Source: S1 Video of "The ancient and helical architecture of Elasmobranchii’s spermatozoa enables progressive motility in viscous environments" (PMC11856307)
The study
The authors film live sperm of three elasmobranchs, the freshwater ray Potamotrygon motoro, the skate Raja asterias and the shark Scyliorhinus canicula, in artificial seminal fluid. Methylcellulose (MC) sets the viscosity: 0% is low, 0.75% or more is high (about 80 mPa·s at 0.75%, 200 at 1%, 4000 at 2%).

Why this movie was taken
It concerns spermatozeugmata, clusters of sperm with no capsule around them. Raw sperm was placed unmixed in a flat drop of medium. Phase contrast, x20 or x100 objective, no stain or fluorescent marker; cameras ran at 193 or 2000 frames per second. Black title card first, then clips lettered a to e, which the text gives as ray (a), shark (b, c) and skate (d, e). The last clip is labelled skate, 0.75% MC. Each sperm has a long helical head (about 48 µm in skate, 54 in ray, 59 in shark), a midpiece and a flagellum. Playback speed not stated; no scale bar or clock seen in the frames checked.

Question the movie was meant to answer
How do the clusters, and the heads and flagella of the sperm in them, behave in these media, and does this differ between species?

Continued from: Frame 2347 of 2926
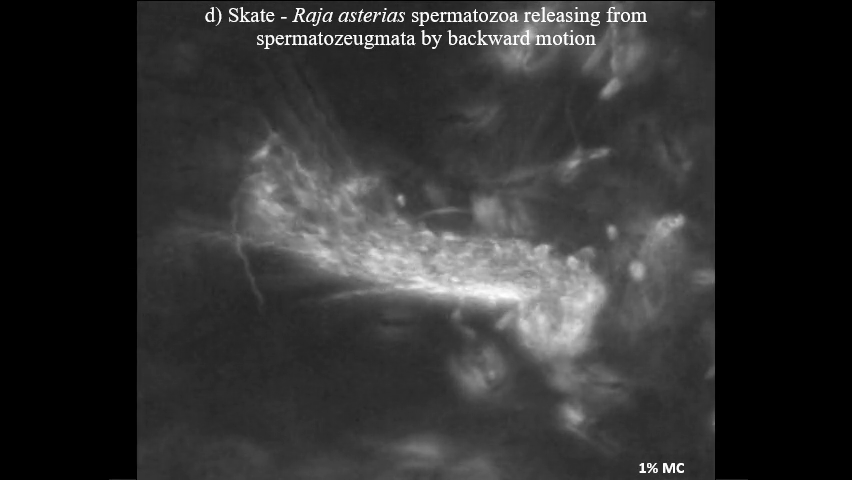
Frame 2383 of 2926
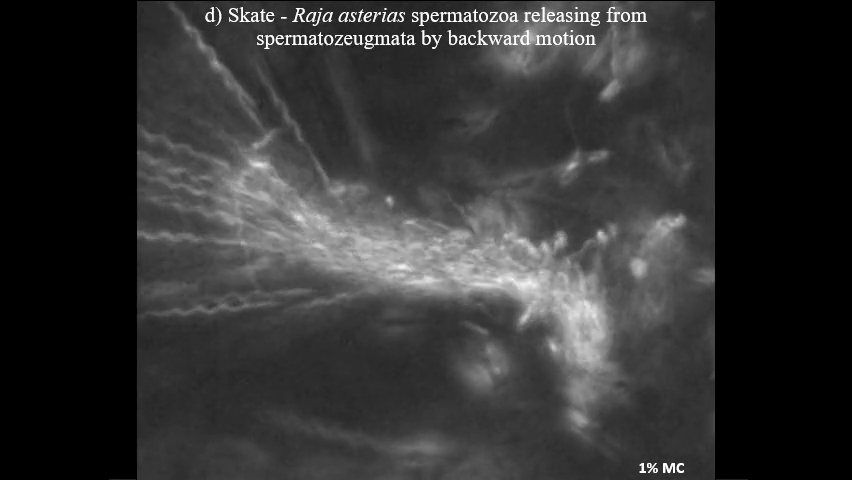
The skate cluster is now releasing many sperm together, mostly from its broad end and head first. Corkscrew heads emerge there and lengthen steadily into a fan, several reaching the edge of the view, and straight midpieces begin to follow, while nearby round bodies stay in place. The cells are therefore propelling themselves, probably with flagella still packed in the cluster pushing from behind. Two lower heads lie like a loose braid, perhaps because neighbouring helices mesh as they advance through the viscous medium. Many cells going within a short time suggests that what held them has loosened, or that they were activated together, but the movie does not show which.

The far lobe narrows and turns streaky as the fan grows, as if flagella are being drawn out of it along the shaft, although it also stretches downward. Small hooks rise on its upper margin, possibly bent flagella or scraps of cytoplasm on them. Shared polarity, with heads at the broad end and tails in the lobe, would explain this largely one-sided exit, unlike the shark's radial star.

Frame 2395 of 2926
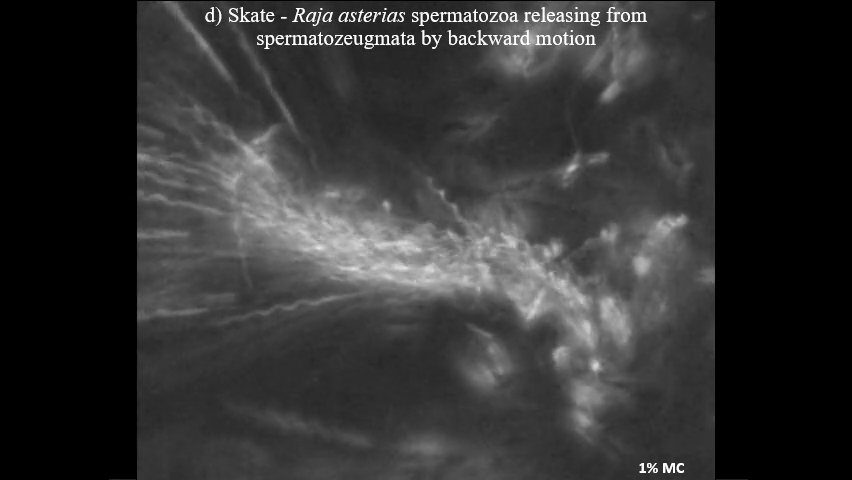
The skate sperm are completing head-first exits, and the order of parts is now visible. On the upper-left tracks, corkscrew heads slide out of view, straight midpieces follow, and behind their blunt rear ends only a thin, faint thread remains, the flagellum. On lower tracks, wavy heads likewise give way to straight midpieces. A smooth flagellum in viscous medium is driven opposite to its wave, so these cells need only the ordinary wave, from midpiece toward tip; the crests themselves cannot be followed. Cells merely going straight in place would not explain the rear ends moving outward.

Release also continues: a lower corkscrew head stands out as earlier ones leave, and another lengthens steadily from the shaft's upper flank, so exit is not only from the broad end. Meanwhile the far lobe thins and splits into strands, probably as flagella are drawn along the shaft behind the departing heads, although spreading or loss of focus could contribute.

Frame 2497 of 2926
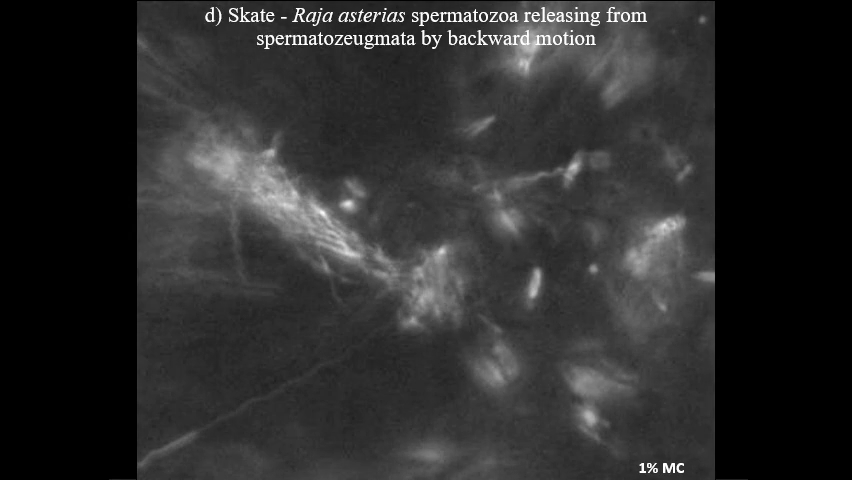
The skate cluster is emptying: its far lobe unravels into curved, beaded strands that quickly clear, leaving a narrower shaft capped by a small tuft. Nearby round bodies hold their places, so the strands, probably flagella with scraps of cytoplasm on them, are being towed out behind swimming heads rather than washed away, though some may have left focus. The cell on the shaft's upper flank exits with its corkscrew head first and its straight midpiece after, another case of head-first release.

Exit is less one-sided than I proposed, because a nearly straight cell also slides up out of the unravelling lobe, so shared polarity is only partial. Below the shaft, a late leaver shows all its parts: the corkscrew head leads, a straight midpiece follows, and a thin, much fainter flagellum stretches back to the cluster. It is plainly swimming forward.

The outgoing fan has thinned, suggesting that most mobile cells have left. The remaining strands are probably tethered or weakly motile.

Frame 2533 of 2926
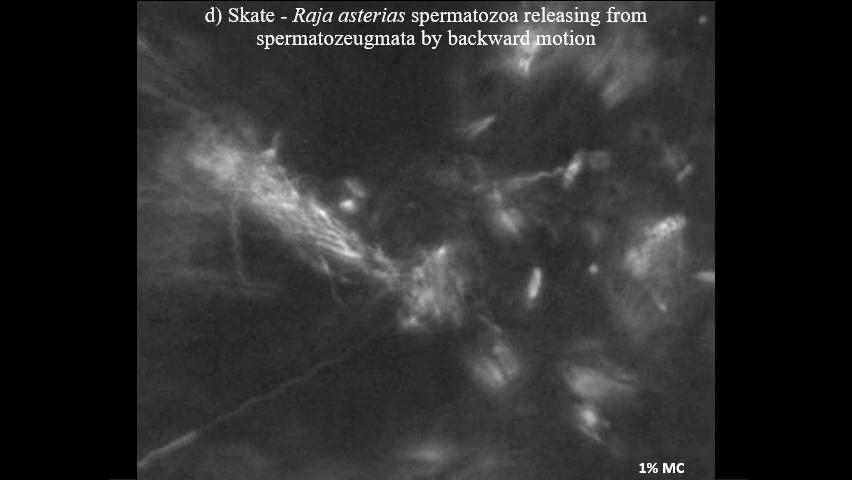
The skate sperm show no visible change over this interval, and that probably says nothing about their motility. The late leaver below the shaft, the frayed threads along the shaft and the terminal tuft all keep exactly the same position and outline, down to each small bend. Cells that had just been swimming would hardly all stop at once, and even immotile ones would normally drift or jitter slightly, so the clip is held on its last image.

The standstill therefore cannot test my suggestion that the remaining strands are tethered or weakly motile. The case for head-first release rests on the earlier exits, where corkscrew heads went first and midpieces and thin flagella followed. It leaves open whether any cell backed away inside the cluster before leaving, as the caption claims.

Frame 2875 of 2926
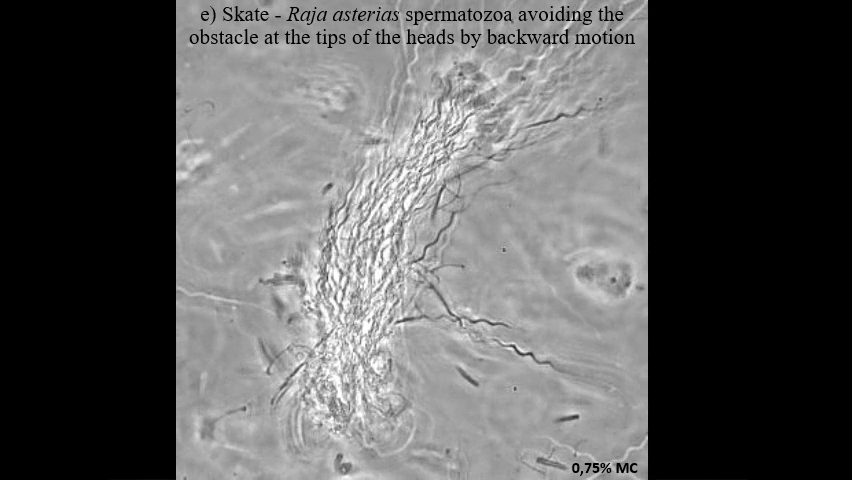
The skate sperm, now a different cluster in 0.75% methylcellulose, back away from an obstacle and then go round it. Corkscrew heads lie side by side in a column, their tips dug into a granular cap like the teeth of a comb. The heads then withdraw together, leaving a clear gap beneath the cap, which hardly moves meanwhile; one flank cell also slips back as flagella there buckle into loops. This is the backward motion the caption names. Reversed flagellar waves could drive it, or elastic recoil of the packed cells, since wave direction is not resolved.

Forward motion then resumes: heads pass beside the cap and stream out beyond it, while the column lengthens, bends and carries the cap along. A neighbouring granular body stays put, so the cells generate this force, probably many parallel heads pushing together.

Cells also leave from the lower mass and right flank, and they too go head first. One at the lower left passes a dark rod, perhaps a shed cytoplasmic sleeve, showing head, straight midpiece and thin flagellum in turn. Head rotation remains unresolved.

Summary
Elasmobranch sperm have helical heads driven by flagella and are held in capsule-free clusters probably by entanglement or a sticky matrix. Times are frame numbers, because playback speed is unknown.

In 2% MC, ray sperm left a stationary core lengthwise and apparently head first, fanning out on all sides (205–661). In 0.25% MC, a shark cluster with curled threads at its margin tightened (691–991), then grew straight spikes that spread around nearly the whole margin (991–1723), probably turning from tails-out to heads-out. In 0.75% MC, other shark clusters shed straight sperm in nearly parallel files that advanced past droplets (1747–1963).

Skate sperm were packed more in parallel. In 1% MC, a club-shaped cluster released a few cells, buckled and frayed (1987–2347), then released many (2347–2497). Cells that could be followed left with the corkscrew head first, then the straight midpiece, then the thin flagellum; the clip then freezes (2533). In 0.75% MC, a column of parallel heads backed out of a granular cap, then advanced past it as the column lengthened and bent (2536–2875). Nearby round bodies stayed almost still, so the cells themselves, not flow, probably powered these movements.

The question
The movie answers partly. Clusters mainly released sperm rather than travelling as units. Free sperm of ray and skate visibly swam head first, and shark sperm probably did after a spiky stage. The species differed more in arrangement: ray and shark sperm spread roughly radially, whereas skate sperm left mostly from one end of a parallel bundle.

Backward motion is seen in the last skate clip, as a short withdrawal of heads whose tips were dug into the cap, followed by forward escape around it. It is not resolved in the 1% MC skate clip, despite the caption.

Each clip shows one or a few clusters, and viscosity changes with species, so its effect cannot be isolated. Head rotation, flagellar wave direction and coordinated beating are not resolved.

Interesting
1. Skate heads withdraw from the cap together, flagella on the flank loop, and heads then pass beside the cap (2616–2811). Reversing could free a blocked helical head that cannot turn inside a bundle. Fairly sure of the withdrawal, unsure whether reversed beating or elastic recoil drives it. Test by high-speed imaging of the flagella during withdrawal, and by blocking dynein.

2. The shark cluster seems to reverse polarity: curled threads shrink as spikes grow, often on other flanks first (991–1723). Inward-driven heads may slide through and emerge opposite, turning a self-holding cluster into a dispersing one. Moderately sure of the change, unsure of the route; tails could simply be drawn inward. Test by sparsely labelling nuclei and mitochondria and tracking cells in three dimensions.

3. A small shark bundle moves fan first toward the star while a droplet stays put (1465–1723). Joined sperm may swim cooperatively. Moderately sure of the movement; joining the star could be overlap. Test by comparing speeds of bundles and single cells across viscosities, with focal stacks.

